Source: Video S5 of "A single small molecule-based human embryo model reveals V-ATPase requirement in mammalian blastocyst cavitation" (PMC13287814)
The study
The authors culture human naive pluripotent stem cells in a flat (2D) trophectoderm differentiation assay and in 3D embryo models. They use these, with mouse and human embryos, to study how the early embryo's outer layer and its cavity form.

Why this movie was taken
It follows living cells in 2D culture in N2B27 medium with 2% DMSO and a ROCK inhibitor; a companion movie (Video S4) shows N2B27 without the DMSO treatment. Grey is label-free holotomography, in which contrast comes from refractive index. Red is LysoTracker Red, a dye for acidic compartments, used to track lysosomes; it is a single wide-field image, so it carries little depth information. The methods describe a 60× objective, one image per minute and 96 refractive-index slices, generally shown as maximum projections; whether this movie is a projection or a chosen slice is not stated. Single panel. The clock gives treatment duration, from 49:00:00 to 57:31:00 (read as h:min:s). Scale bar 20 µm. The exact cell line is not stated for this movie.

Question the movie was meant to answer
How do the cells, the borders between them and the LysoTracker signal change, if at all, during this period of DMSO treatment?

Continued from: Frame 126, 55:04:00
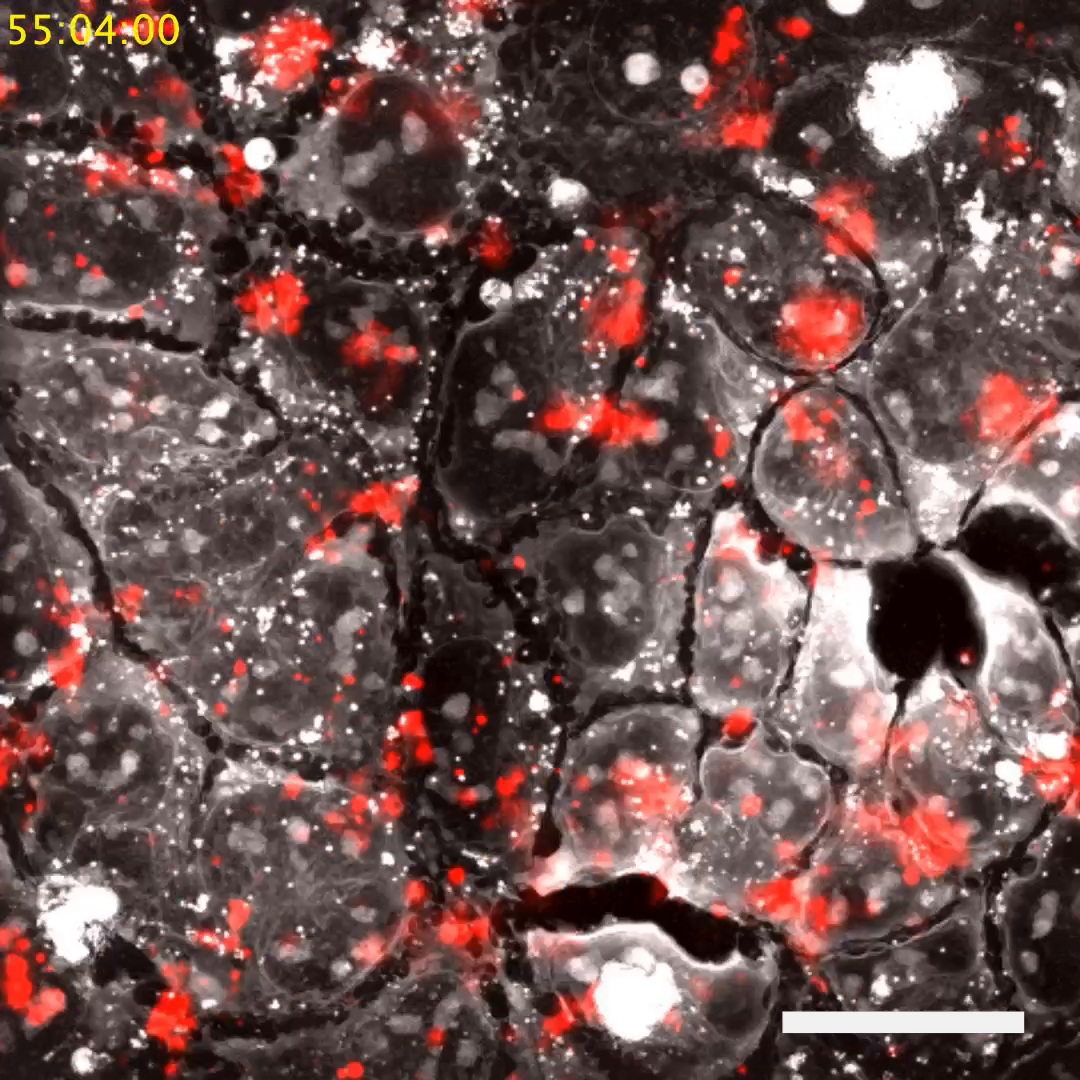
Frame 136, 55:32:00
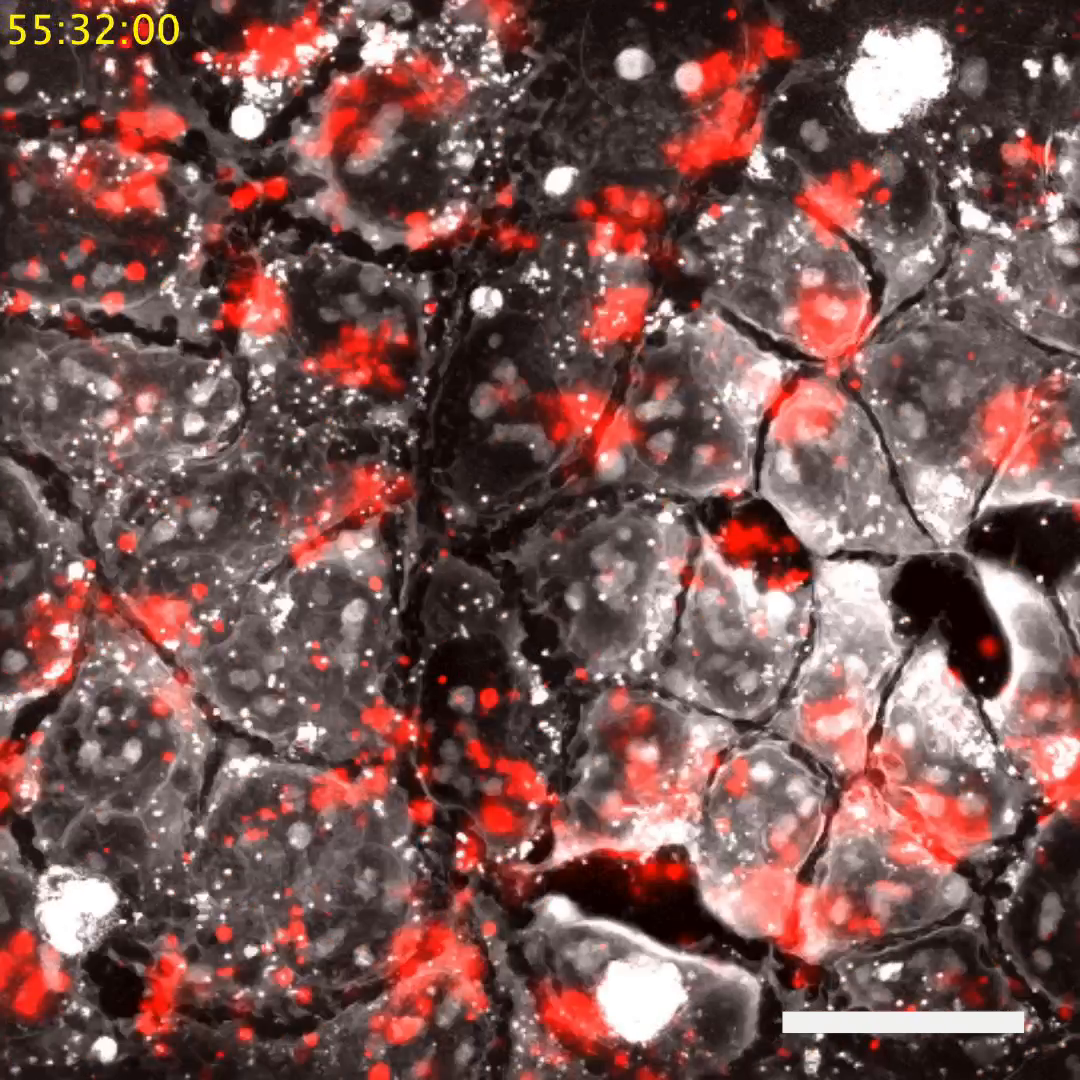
Fluid is again filling spaces that had recently emptied, so these junctions cycle rather than drain once. The collapsed cleft below the lower daughter cell began reopening by 55:18 and was a rounded pocket by 55:25. Over the same period the large pocket to its right narrowed and extended downward along the next contact, and the cell beneath it became denser, again facing the fluid. The lower-left cleft thinned by 55:11, ballooned at one end to about 8–9 µm by 55:25, then flattened. Local exchange or pressing by neighbours could explain this; a connecting channel is still not visible.

LysoTracker coverage kept climbing after 55:04, reaching about three times its 54:57 level by 55:18, then levelled off, with broader, hazier clusters in most cells. The climb over three time points and the plateau argue against a one-frame glitch, but renewed dye uptake, more acidic compartments or a changed focus could each produce it.

Clusters now overlap both reopened spaces but almost spare the large right-hand pocket. The dye stays mostly in discrete clusters, and some were already beside the collapsed cleft. Lysosomes in cytoplasm above or below the fluid could look the same, so neither release nor fusion is shown.

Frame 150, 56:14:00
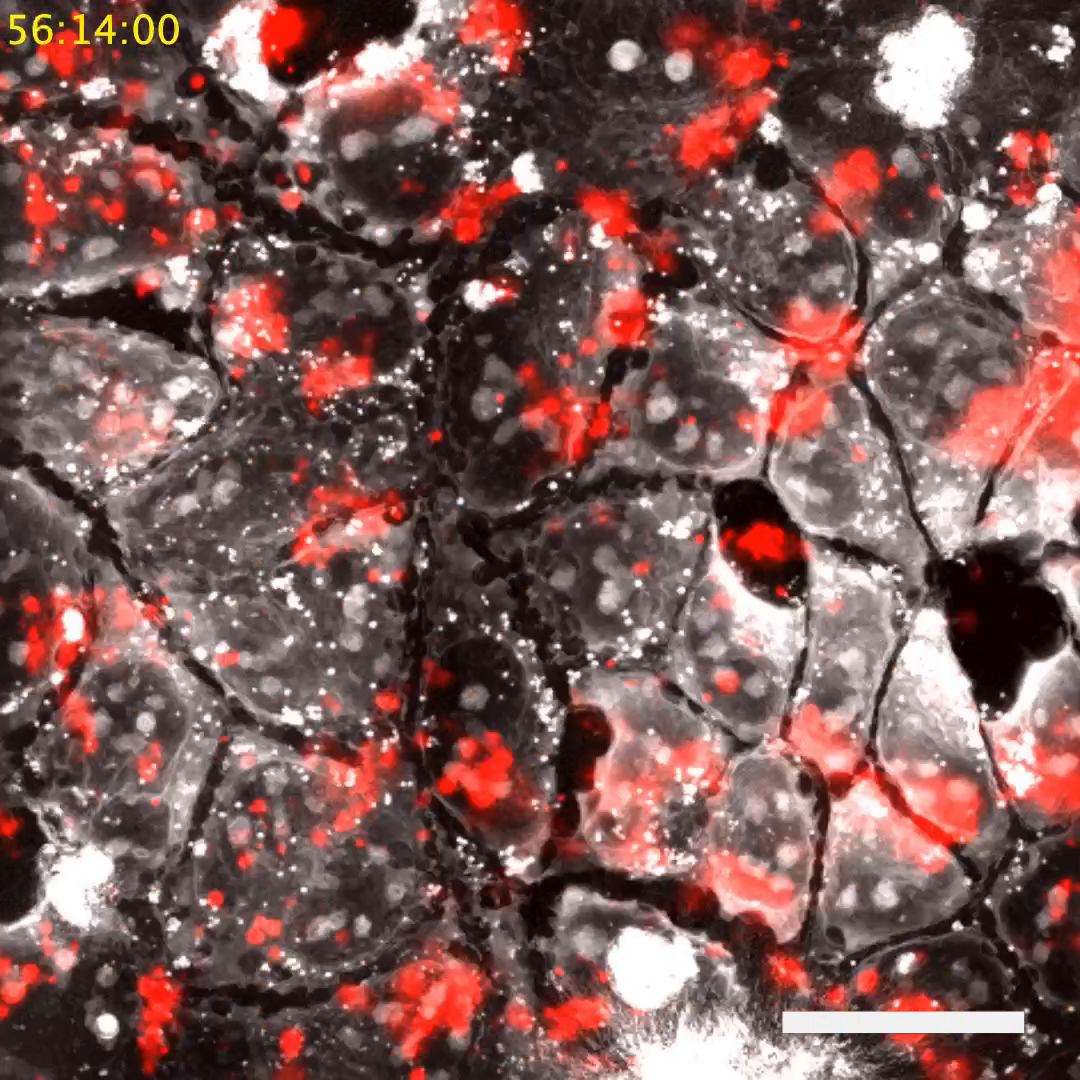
Fluid spaces now appear to join as well as fill and empty, which makes exchange between neighbours more plausible. At 55:53 a second pocket beside the lower-left dense cell was separated from the existing cleft by only a thin partition. By 56:00 both formed one triangular space nearly 20 µm long, and the adjoining cell was compressed into a dense edge. Between 56:07 and 56:14 the space collapsed to a cleft and a small residual pocket, and that cell relaxed. The two right-hand spaces likewise became one by 56:00, though a closing contact could have hidden one of them.

The pocket below the lower daughter closed by 55:53, then reopened by 56:07. Its LysoTracker cluster stayed at that site throughout, so it probably lies in adjacent or overlying cytoplasm; neither delivery nor fusion is shown.

Among the upper-left cells, the space above them, open once before around 54:15–54:57, refilled by 56:00, and a cleft below began widening by 56:07–56:14. Fluid cycling is thus not confined to the right-hand group.

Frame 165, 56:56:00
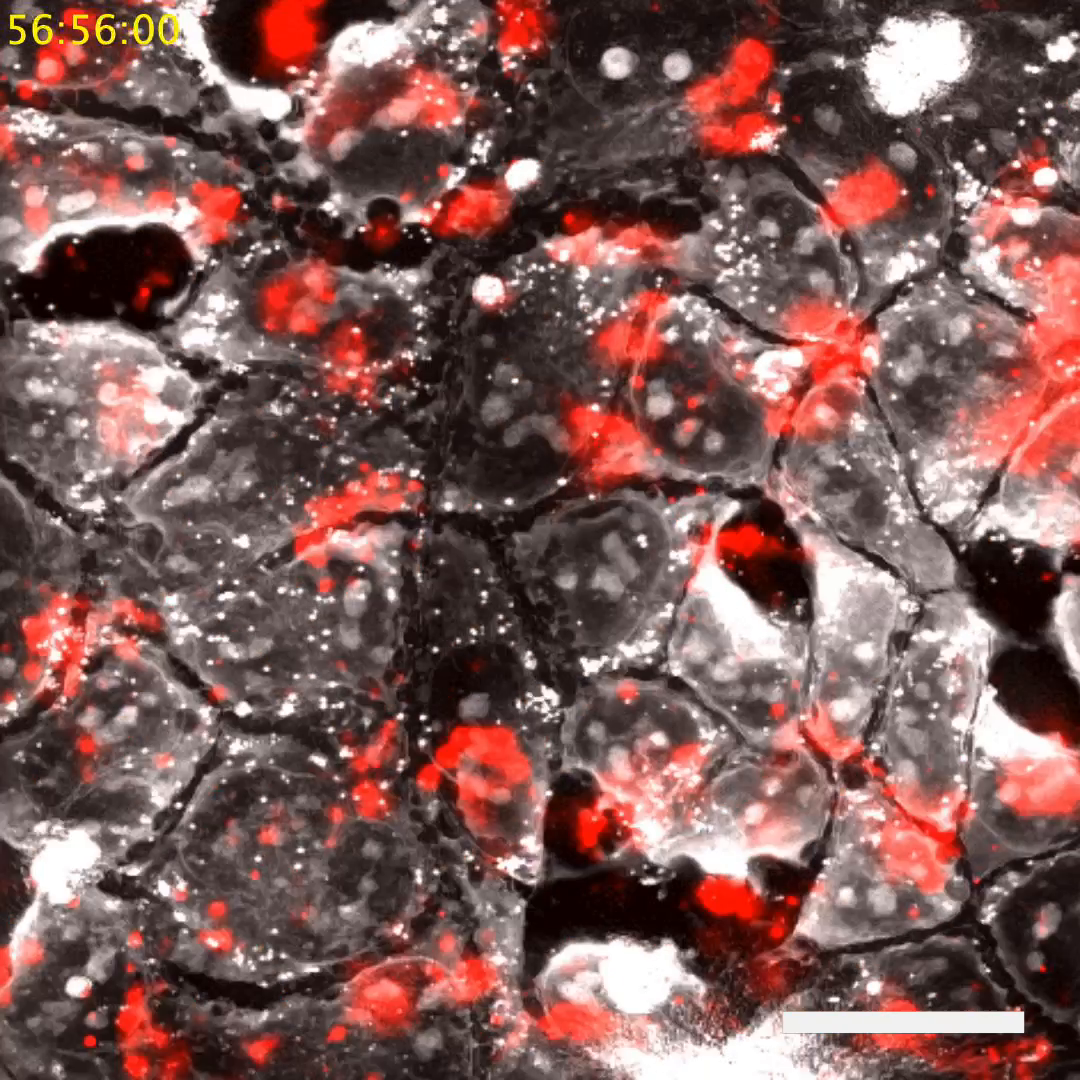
Fluid spaces keep refilling, and the cycling is now strong in the upper-left group. There a cleft between two cells grew in steps into a pocket about 14 by 8 µm, mostly by 56:42, and the cells facing it became denser along their edges, consistent with pressing or water loss.

The lower-left cleft widened again by 56:28, looked nearly closed at 56:42, and by 56:49–56:56 was about 24 µm long. Such rapid swings could reflect transfer between existing spaces, but the nearby right-hand pockets did not change in step in the opposite direction, and distortion near the very refractile body makes the 56:42 closure uncertain. The pocket below the lower daughter shrank by 56:28, then refilled as the cell beneath it became densely compressed again. The large right-hand space is now split by a thin contact, so the joining seen earlier is probably reversible.

LysoTracker clusters overlap the lower spaces, while the upper-left pocket grew with only a few puncta. Acidic clusters therefore still do not predict opening.

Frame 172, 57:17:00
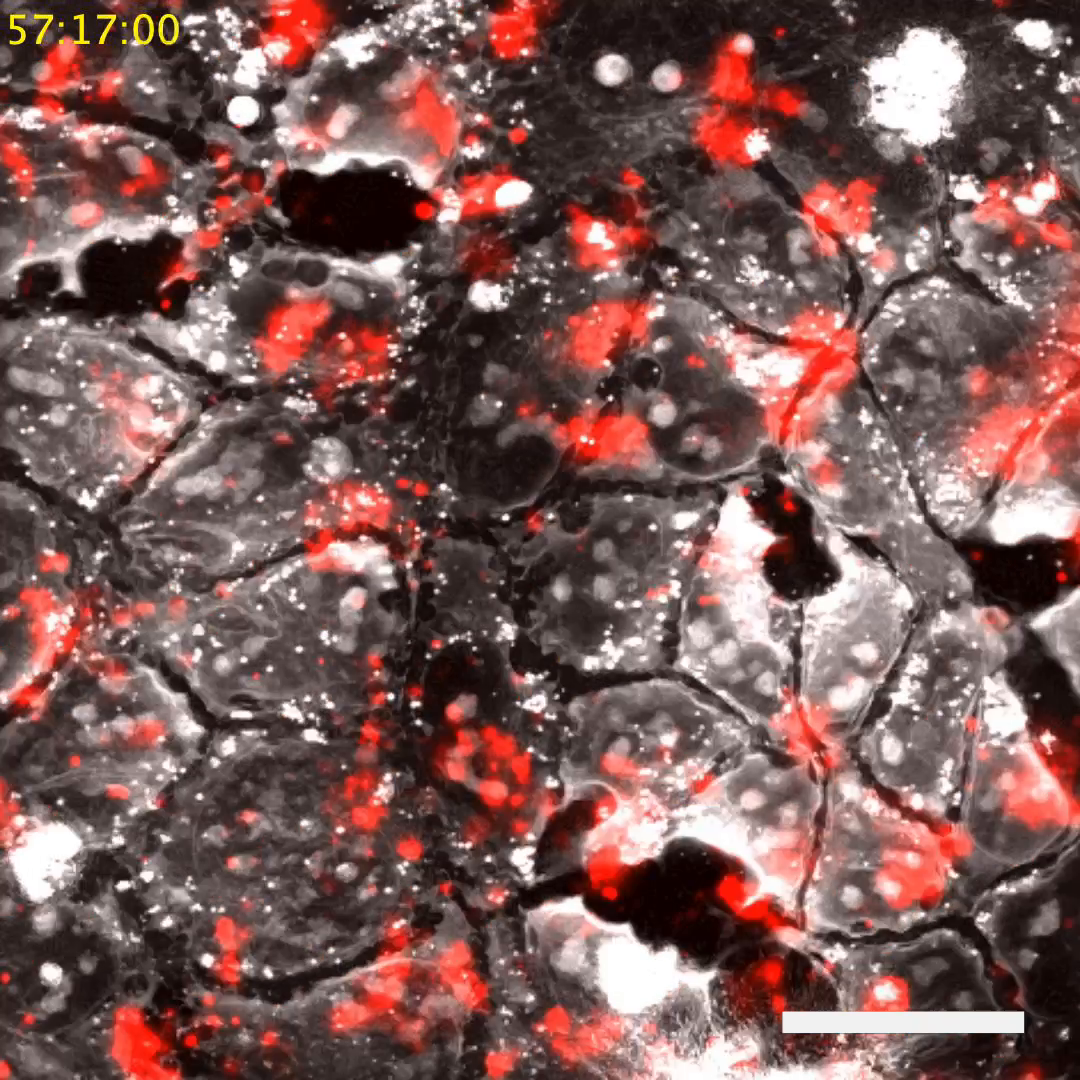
The upper-left cells are still trading fluid between junctions, and one site fills quickly as others nearby empty. A beaded cleft there swelled into a pocket about 7 µm wide by 57:03 and 13 µm by 57:10, then held steady. Over the same steps, the low-index space above it and the long cleft to its right largely closed, and the older pocket to its lower left later shrank and became partitioned. This favours local redistribution over new secretion alone, though no channel is visible.

The lower cleft thinned to a band by 57:10 as the cell above relaxed, then ballooned to roughly 17 by 10 µm by 57:17, and that cell's facing edge became dense again. Below the lower daughter, the pocket lengthened between two cells by 57:10, then shortened; the right-hand cell also became denser where it faces the fluid.

The LysoTracker cluster at this last pocket, which I had described as staying put, shifted or dispersed by 57:10 while the pocket persisted. A local acidic cluster is therefore not needed to keep the space open.

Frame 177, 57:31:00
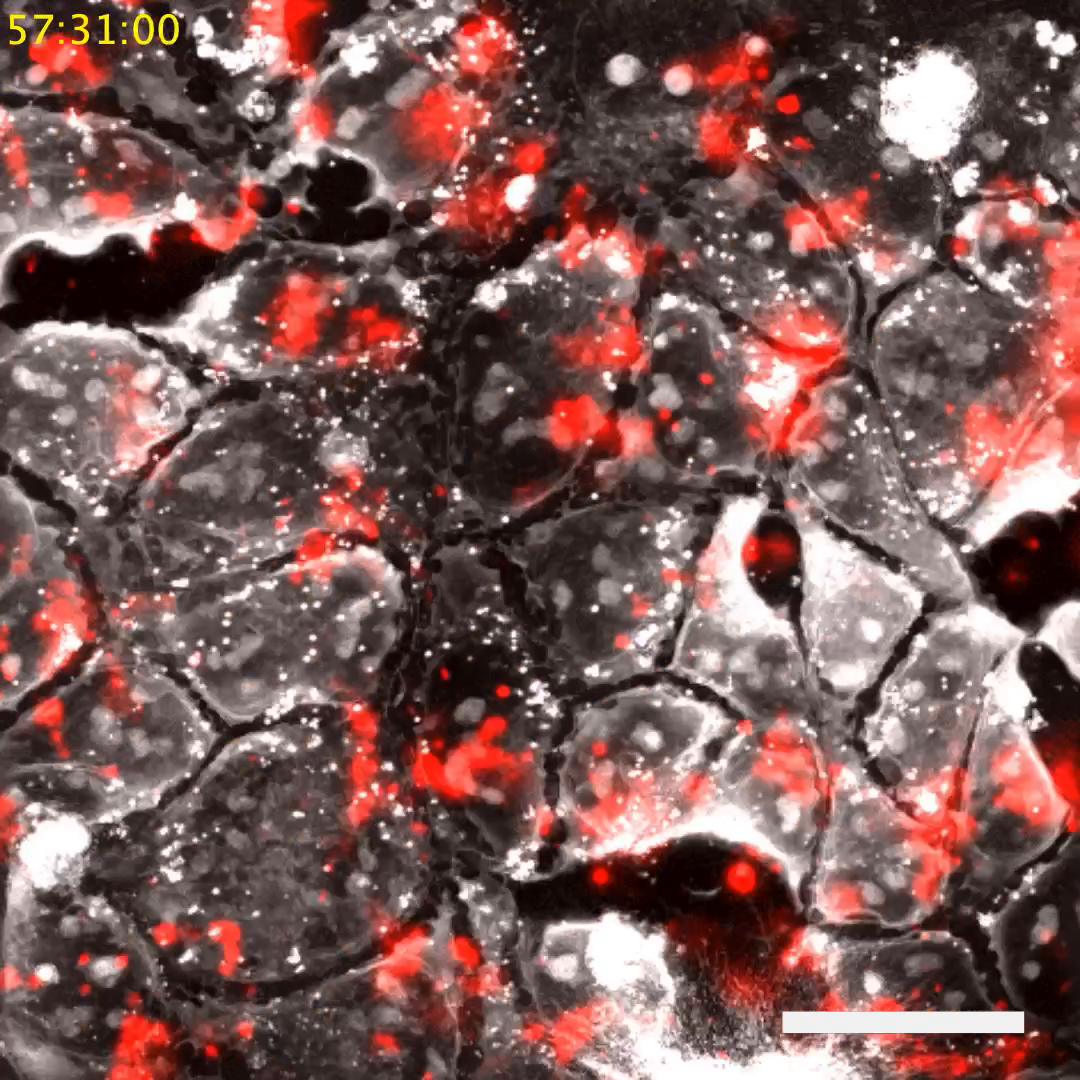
The sheet ends this recording still shuttling fluid between many small spaces. In the upper-left group, the newer pocket shrank by 57:24 and broke into small lobes by 57:31, while the partitioned one to its lower left expanded and became a single space about 20 µm long. That paired timing supports local transfer, and the lost partition shows such dividing contacts can be reversible. Below the lower daughter, the pocket ballooned to about 8 by 13 µm by 57:24, pressing both flanking cells into dense rims, then lost about two-thirds of its area by 57:31. The lower pocket became a smooth dome about 24 µm long beneath compressed cells.

A round LysoTracker body about 2–3 µm wide overlaps this dome, next to a thin refractile strand at 57:24. It could be an acidic vesicle, a tethered fragment or cytoplasm at another depth; fusion is not shown. Signal overlapping the daughter's pocket is equally ambiguous. Over these hours, borders opened and closed repeatedly and open space grew several-fold, yet no single lasting cavity formed. LysoTracker coverage rose about threefold, almost all of it between 55:04 and 55:18, without tracking the opening of individual borders.

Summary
This crowded human cell sheet, under trophectoderm-type conditions, holds fluid in spaces between cells, and its borders give way and re-close as that fluid moves. At 49:00 the spaces are mostly narrow, beaded clefts. By 50:03 one cleft had widened as its neighbouring cell turned dense, and both had largely reversed by 51:06, so density need not mean death. A smooth pocket of about 5 by 12 µm formed at a multicellular corner by 52:16. One cell was condensing its chromosomes by 52:30, separated them by 53:47 and had divided by 54:01 despite the ROCK inhibitor. Some corners were reused: one opened at 51:06, collapsed by 51:27 and reopened from 53:33. From 55:04 pockets filled, joined, split and collapsed, and the upper-left group cycled strongly from 56:14. Clearly open space rose from about 70 µm² in the first two hours to about 310 µm² in the last 70 minutes, so fluid accumulated as well as moved. At 57:31 several pockets coexist, one about 24 µm long, but no single lasting cavity has formed.

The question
Partly answered. Borders change clearly: mostly thin clefts at 49:00 become large, unstable pockets by 55:04, 56:14 and 57:31, while facing cells become compressed and dense. LysoTracker covers about 5% of the field until 54:57, rises threefold by 55:18, then stays level. More acidic compartments, dye uptake or focus could explain this, especially as the unlabelled image also jumps at 55:04. Pockets began enlarging before this rise, and no consistent link to border opening appears: some pockets overlap clusters (56:14, below the daughter cell), others have few. In Video S4, without DMSO, LysoTracker coverage instead falls by about half, cells round up and draw apart, and one round space about 6 µm wide persists beside a cluster. That contrast is compatible with a DMSO effect, but one field each, with different cells and display, cannot establish it.

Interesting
Cells facing fluid become dense, then recover (50:03–51:06, and repeatedly from 52:16). This could be water loss, pressing by fluid, or a change in height. I am confident of the reversibility, not the cause. Full 3D refractive-index volumes would separate lost volume from altered shape; aquaporin or ion-pump inhibition would test water movement.

Some neighbouring spaces fill and empty in opposition. This is clear in the upper-left group (56:56–57:31), weak between the right-hand pockets, and absent for the lower-left space, so exchange is probably local. In mouse embryos, connected microlumens coarsen into one cavity [PMC8445475]. In Video S6, another DMSO culture, basolateral spaces merge into a large cavity after about 60 hours, so these pockets may be an earlier stage. Injecting a fluorescent dextran into one pocket, with tight-junction labelling, would test connection and sealing.

Round LysoTracker bodies overlap the lower fluid dome at 57:31, and a cluster overlaps the daughter's pocket at 56:14. Mouse embryos secrete vesicles into intercellular space as the lumen begins [PMC6912163], but here the bodies could equally be cell fragments or cytoplasm at another depth. My confidence that they are inside fluid is low. Overall, coverage within pockets is no higher than elsewhere. If the unlabelled image is a full projection, cytoplasm above or below should show; if a slice, it could be hidden. Confocal LysoTracker with a membrane label would place them; surface LAMP1 staining or a pH-sensitive lysosomal reporter would test exocytosis.

